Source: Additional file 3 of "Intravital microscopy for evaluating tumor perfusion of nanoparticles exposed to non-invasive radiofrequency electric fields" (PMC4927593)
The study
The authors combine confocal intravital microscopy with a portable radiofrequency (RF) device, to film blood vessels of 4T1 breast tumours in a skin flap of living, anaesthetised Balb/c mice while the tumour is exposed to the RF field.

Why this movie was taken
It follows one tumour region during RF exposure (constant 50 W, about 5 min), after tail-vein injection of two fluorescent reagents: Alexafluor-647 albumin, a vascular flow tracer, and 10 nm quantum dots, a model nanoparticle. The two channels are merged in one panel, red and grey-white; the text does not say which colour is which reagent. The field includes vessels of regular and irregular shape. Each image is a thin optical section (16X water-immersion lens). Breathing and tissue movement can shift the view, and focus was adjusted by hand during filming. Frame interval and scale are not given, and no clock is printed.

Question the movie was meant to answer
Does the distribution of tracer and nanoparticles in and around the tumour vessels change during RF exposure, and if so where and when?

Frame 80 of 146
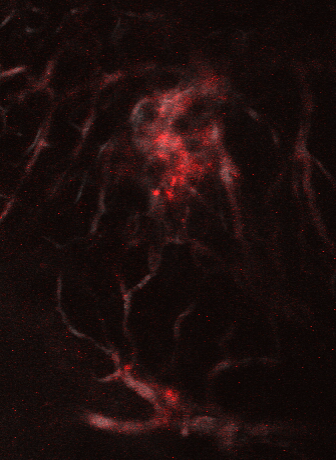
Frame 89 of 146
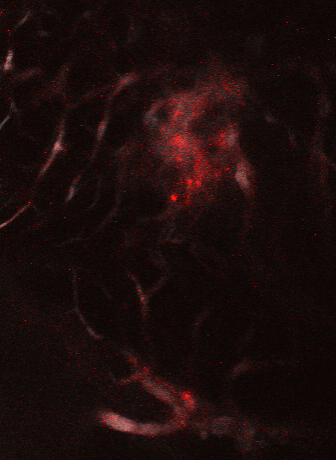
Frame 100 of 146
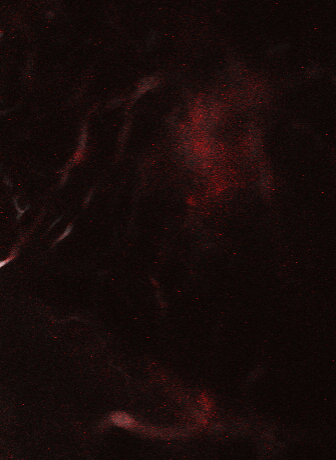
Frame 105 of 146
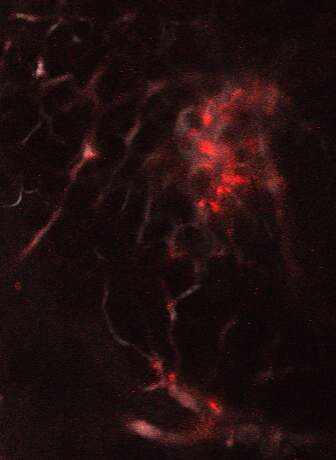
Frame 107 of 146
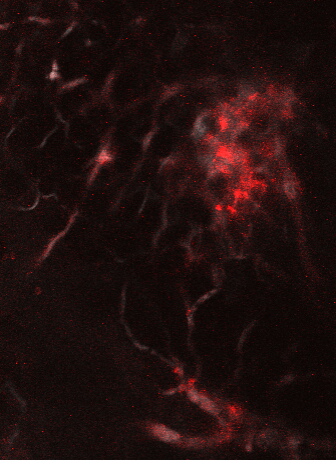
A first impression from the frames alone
The two reagents part after sharing the same vessels: one becomes compact fixed clumps, the other stays an even vessel outline. Seen: both signals rise together in the tangle up to about frame 73. Afterwards one resolves into discrete clumps that keep their relative positions through breathing, while the other falls back and outlines loops around dark cores. Established: soluble plasma tracers and nanoparticles can be cleared, trapped and phagocytosed differently. Inference: the clumping reagent behaves as if particulate or endocytosed, so it may be the quantum dots. The channel identities are not given, and albumin can also be taken up by cells. A nanoparticle separating from plasma tracer within one exposure, and mainly in the irregular bed, bears directly on the study's question. Depth change and different photobleaching or photobrightening could mimic part of it.

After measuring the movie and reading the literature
Nanoparticles form fixed spots in heated tumour vessels
While one mouse tumour was heated by radiofrequency, injected nanoparticles and albumin both spread into a haze in a tangled vessel, but the nanoparticles alone also formed bright spots, at least two of which stayed fixed to the tissue of a larger, ordinary-looking vessel.

Start with what counts against the finding. The first reader said that an equal ratio shift in vessels without deposits would point to bleaching, gain or spectral effects. That is partly what happens: a deposit-free vessel near the trunk doubles its red/grey ratio between frames 46 and 146, and the upper-left region doubles before deposits arrive there. Nor do quantum dots simply compact while albumin spreads. Both form a haze in the tangle, and the overall concentration of dot signal falls slightly. A control, an unheated movie with both reagents, does not exist here.

What survives is spatial, within single frames. Fig 6 identifies red as quantum dots and grey as albumin. Red spots that exceed twice the local vessel ratio go from 1-2 of 4-8 early to 28-31 of 46-50 at the end; the inverse, albumin-only spots, shows no such late rise (3-7 of 25-36). At six hand-marked sites the spot exceeded its surroundings in 35 of 37 measurements. Two of two trunk spots keep their separation, 48-51 pixels in 8 of 8 frames, through large drift, so they are fixed to tissue. One of them gains about 1.7-fold in excess dot signal; the other's contrast does not grow.

Timing and place differ from the first description. A trunk spot is clear at frame 46, well before frame 74, and spots are not confined to the tangle: they occur on the ordinary-looking trunk and later at upper left. Albumin does not stay an even outline; its bright lumens fade.

The paper says both reagents are released when an irregular vessel bursts, and only there. It does not mention spots or parting. Yet its own surface plots show it: albumin peaks flatten by t260 while quantum-dot peaks stay high. Its area fractions show that both spread.

Mechanism is untested. The spots lie on albumin-bright places, not in dark cores, which fits retention at injured wall, beneath it, or in clotting lumen. The laboratory's earlier work reports stagnation near 44 °C, and such dots can promote thrombosis, though heparin prevents it and was used here. Uptake by wall cells or phagocytes, and autofluorescence of heated blood, remain open. Heat, time and laser dose rise together.

The nearest published result is wall clustering of one particle type while another spreads in unheated 4T1 tumours. New here, in one animal, are quantum dots against albumin, within minutes, during heating. Sham-heated movies, z-stacks and platelet or wall markers would decide.

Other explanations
1. Uptake by endothelium, perivascular macrophages or adherent phagocytes (first reader), about 0.25. For: spots of about 6-10 px could be cell-sized (scale estimated by eye); carboxyl QDs enter cultured endothelium within 1 h. Against: clumps lie on albumin-bright pixels, not in dark cores, though this does not exclude wall cells; no marker.
2. Bleaching of albumin dye or QD brightening: likely part of the ratio drift (lower-left vessel doubles without deposits), but about 0.07 as the whole story. Against: it cannot make fixed QD spots beside unspotted vessel in the same frame (35 of 37).
3. Focus or depth: changes brightness in steps (f45, f59, f105, f133) and probably affects spot counts, since many new spots appear after refocusing; about 0.07 as the whole story. Against: albumin-only spots do not rise likewise, and spots A and B recur across focus states.
4. Autofluorescent heated blood or tissue in the 488 nm-excited band, about 0.08: not excluded; no QD-free heated control.
5. Spectral bleed-through, about 0.02: bands 580-620 and about 665-735 nm.

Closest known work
Nearest: PMC10674452 (opened). In 4T1 mice, PLGA particles form local clusters along tumour vessel walls over 20-30 min, liposomes form perivascular microleakages, magnetite spreads widely, and co-injected types leak at different sites; trapping under the endothelial basement membrane is proposed. Same: one agent clusters at the wall while another spreads. Left as new here: 10 nm QDs against co-injected albumin, under RF heating, within a few minutes, with spots also on a regular-looking trunk.
PMC4550384 (opened): same lab, tracer leakage, then stagnation and coagulation near 44 °C; no nanoparticle spots in the passages read.
PMC2599752 (opened): carboxyl CdSe/ZnS QDs cause heparin-sensitive lung thrombosis; no tumour or heat.
PMC3928046 (opened): 42 °C raises silicon-disc adhesion to tumour vessels 3-6-fold via E-selectin.
PMC8534089 (opened): liposomes extravasate only after heating. PMC11615809 (opened): carboxyl-QD uptake by cultured endothelium. PMC5347121 (opened): RF raises albumin uptake; no particle comparison.
PMC2750102 and PMC3212239: search results only, not opened.

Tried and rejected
Ratio over time as proof of separation: withdrawn, because a deposit-free vessel doubles too. 'QD compacts while albumin spreads' as a whole-signal claim: withdrawn. 'Spots grow' holds for B's excess signal (about 1.7-fold) but not for B's diameter or A's contrast. Saturation: at most a few hundred pixels at the sampled frames. Clump area against sharpness, r=-0.23, argues against sharper focus making clumps, but the steps at refocusing remain. Dark-core location was tested and not found. The fork and upper-left tracks used hand seeds and partly merge, so they do not support rigidity. Frame times were matched by eye. Searches on pigment labelling of leaky venules and on vascular bursts returned nothing relevant.

